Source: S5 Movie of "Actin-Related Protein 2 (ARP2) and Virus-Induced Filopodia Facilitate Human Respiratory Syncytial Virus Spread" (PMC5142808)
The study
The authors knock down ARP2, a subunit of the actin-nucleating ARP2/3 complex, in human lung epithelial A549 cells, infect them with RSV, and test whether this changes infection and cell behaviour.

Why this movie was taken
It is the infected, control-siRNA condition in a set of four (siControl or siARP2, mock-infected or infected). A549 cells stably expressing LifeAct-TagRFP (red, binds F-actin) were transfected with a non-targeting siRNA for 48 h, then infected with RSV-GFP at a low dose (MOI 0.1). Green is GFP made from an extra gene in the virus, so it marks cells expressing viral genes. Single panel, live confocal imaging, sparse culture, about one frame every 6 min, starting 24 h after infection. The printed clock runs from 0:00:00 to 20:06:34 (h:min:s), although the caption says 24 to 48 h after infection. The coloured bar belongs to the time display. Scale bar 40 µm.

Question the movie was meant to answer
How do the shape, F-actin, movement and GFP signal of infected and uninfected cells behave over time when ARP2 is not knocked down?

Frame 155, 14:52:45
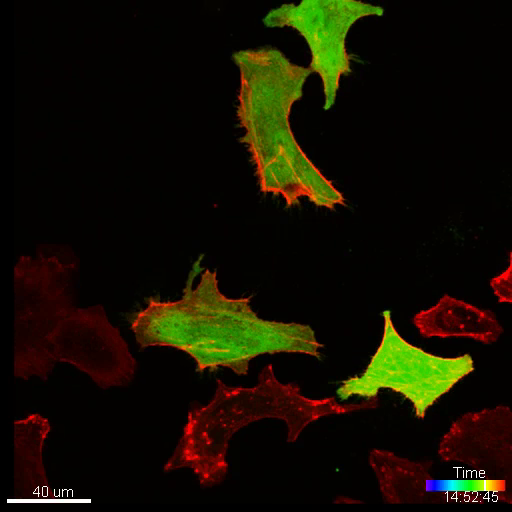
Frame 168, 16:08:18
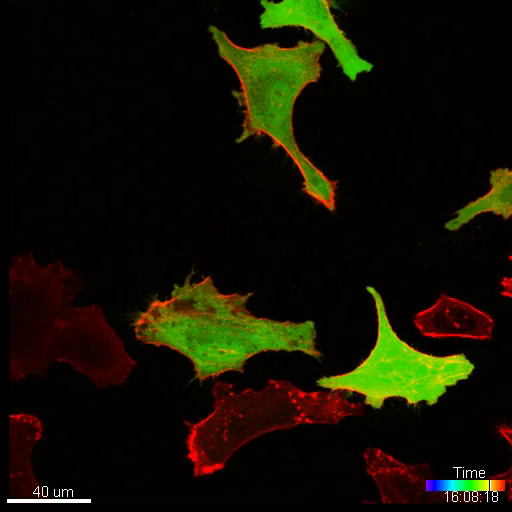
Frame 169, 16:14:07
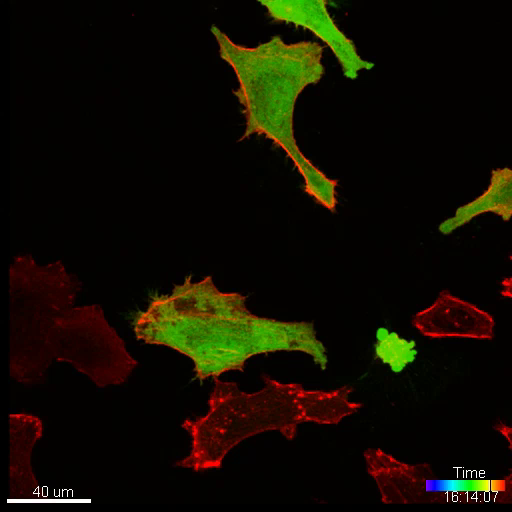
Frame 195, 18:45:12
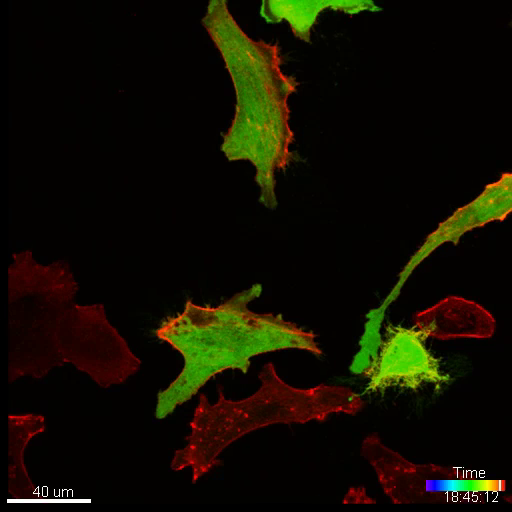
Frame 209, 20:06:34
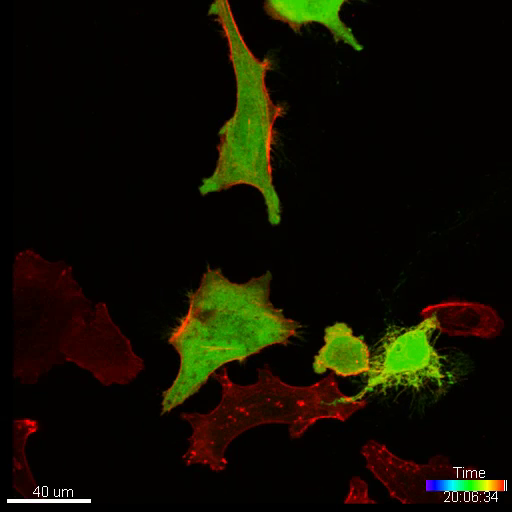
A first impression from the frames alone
The recovering cell rebuilds a dense, branched actin fringe within its old footprint instead of a sheet. Frames: before the collapse this cell had smooth edges, lobes and stress fibres. Afterwards short spikes appear by 17:06 and become a dense, forked, LifeAct- and GFP-containing fringe that persists to 20:06 while the body stays small. No other cell in the movie makes this structure. Faint strands in the former footprint were already visible at 16:14. Inference: the cell may be respreading along its own retraction fibres, perhaps with actin refilling them. An alternative is a switch to virus-linked filopodia formation, which would matter because filopodia can contact neighbours.

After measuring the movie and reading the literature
Collapsed infected cell respreads as a spiky fringe
One RSV-infected cell that suddenly rounded up grew back as a dense fringe of actin-containing spikes that at first lay on threads it had left behind; two collapsed cells without viral signal in other virus-treated wells made similar fringes, but no comparable collapse was found in virus-free wells, so the role of the virus stays open.

One RSV-GFP cell that has been spread for hours collapses within a 6-min interval (frames 168-169), blebs, becomes a smooth ball and grows back as a dense fringe of spikes rather than a sheet. The fringe is real: skeleton length per body perimeter rises from 0.13 at frame 173 to 0.31-0.48 at 184-187, and GFP and LifeAct advance outward while background stays flat. Forking is visible, but true branching is unproven.

The decisive control is missing. Mock movies S3 and S4 contain two roundings, both divisions, and neither left a lasting fringe; no non-mitotic collapse occurs there. A viral contribution therefore cannot be excluded.

The first reader's overlay test gives a two-part answer, in this one cell. Early fringe follows strands left in the footprint: ridge maps correlate 0.57 at 176-178 and 0.32 at 183-185, against rotated nulls of at most 0.13. Outer strands remain identifiable to the end (0.37, null 0.18). Near the body the match to frames 175-177 holds to about 191 (0.45, null 0.22) and is no better than chance by 194-209; the match to the earliest strands is marginal throughout. So regrowth starts on retraction fibres and is then remodelled. 'Within its old footprint' hardly exceeds what distance predicts (74-85% against 68-81%).

The uniqueness claim fails in part. A fibre fringe or halo appears on 4 of 4 collapsed, non-dividing cells examined closely: two GFP-positive cells here, one of which lysed, and GFP-negative cells in S12, which fragmented, and in siARP2 S6. Two of four lacking GFP argues against a need for detectable viral gene expression. All four, however, were in RSV-treated wells, and guidance was not tested in the other three.

The source paper describes S5 only as filopodia formation, motility and spread. Its fixed images show long, partly forked projections on infected cells, and S3 Fig a small rounded cell with a radial halo. It does not mention collapse or regrowth in the passages read. Respreading of daughter cells along retraction fibres is established (PMC7614879), and detaching interphase cells also leave them (PMC10165398).

Verdict: a real, single-cell case of a known kind, fibre-guided early regrowth (about 65%), with RSV filopodia a live contributor. What is left as new is an in-place example in a non-dividing infected cell. That such fringes inflate counts of virus-induced filopodia is inference. Polymerisation within fibres, viral protein in them and the cause of collapse are untested.

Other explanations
1. RSV-driven filopodia (F protein/ARP2) as the main cause, about 25%; as a contributor, open. For: strongly GFP-positive; RSV and F induce long filopodia (Figs 7, 10, 11, S3, S4); all 4 fringed cells were in RSV wells, while 2 of 2 mock roundings (both divisions) left no lasting fringe; processes reach neighbours. Against: this cell lacked the fringe for hours while GFP-bright; 2 of the 4 fringed cells were GFP-negative, one in an siARP2 well. GFP-negative does not mean unexposed, and knockdown may fail in single cells.
2. Degeneration rather than recovery, about 10%. For: an earlier haloed cell lysed and the S12 cell fragmented. Against: this cell keeps GFP and LifeAct and expands for over 3 h, to the end of the movie.
3. Post-mitotic respreading, under 5%: one cell, no cleavage; divisions in S3, S4 and S13 look different.
4. RSV filaments stuck to the substrate: low for the bright fringe (continuous with the body, carries LifeAct), possible for some faint distal threads.
5. Imaging artefact, about 2%: flat background, gradual growth over many frames. Dim frames do occur (main 135-137, S3 241) but not in the frames measured.

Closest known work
PMC7614879 (opened), nearest: mitotic cells stay attached by actin-rich retraction fibres and daughters respread along them into the mother's footprint. Same: fibre-guided refilling. Differs: mitosis, uninfected.
PMC10165398 (opened): detaching interphase HeLa cells round and leave retraction fibres; tips slip; cells can respread when replated. Differs: enzymatic detachment, no in-place regrowth described in the passages read.
PMC5142808 (source, opened): RSV induces actin filopodia that touch neighbours; no link to collapse.
PMC5040343 (abstract only): HMPV induces intercellular extensions and branched cell-associated filaments.
PMC2262946 (abstract only): MHV-68 induces long branched actin fronds.
PMC8781601 (abstract only): review of ARP2/3 and RSV filopodia.
Left as new: one in-place example in a non-dividing, infected cell whose fringe outgrows the old fibres.

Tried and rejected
Ridge correlation without drift correction put the late match near zero; drift of up to 3.5 px was tracked on the footprint itself and the test repeated: the distal match survives, the late proximal match does not. Because drift was estimated on the same distal strands, distal late values are somewhat favoured. Red neighbours were rejected as drift markers because they move. Fringe area after 190 was dropped because a second green cell merges into the mask. Area/perimeter shape was uninformative (pre-collapse circularity 0.26-0.40). Branch counts were too noisy. The S12 mask touches neighbours in places, so its metric is only supportive. Footprint confinement was near chance. My first statement that S4 had no rounding was wrong: the scan and a closer look found a division at 24-34. The scan is noisy in motile and confluent fields (S12 and S13 hits were not all inspected).

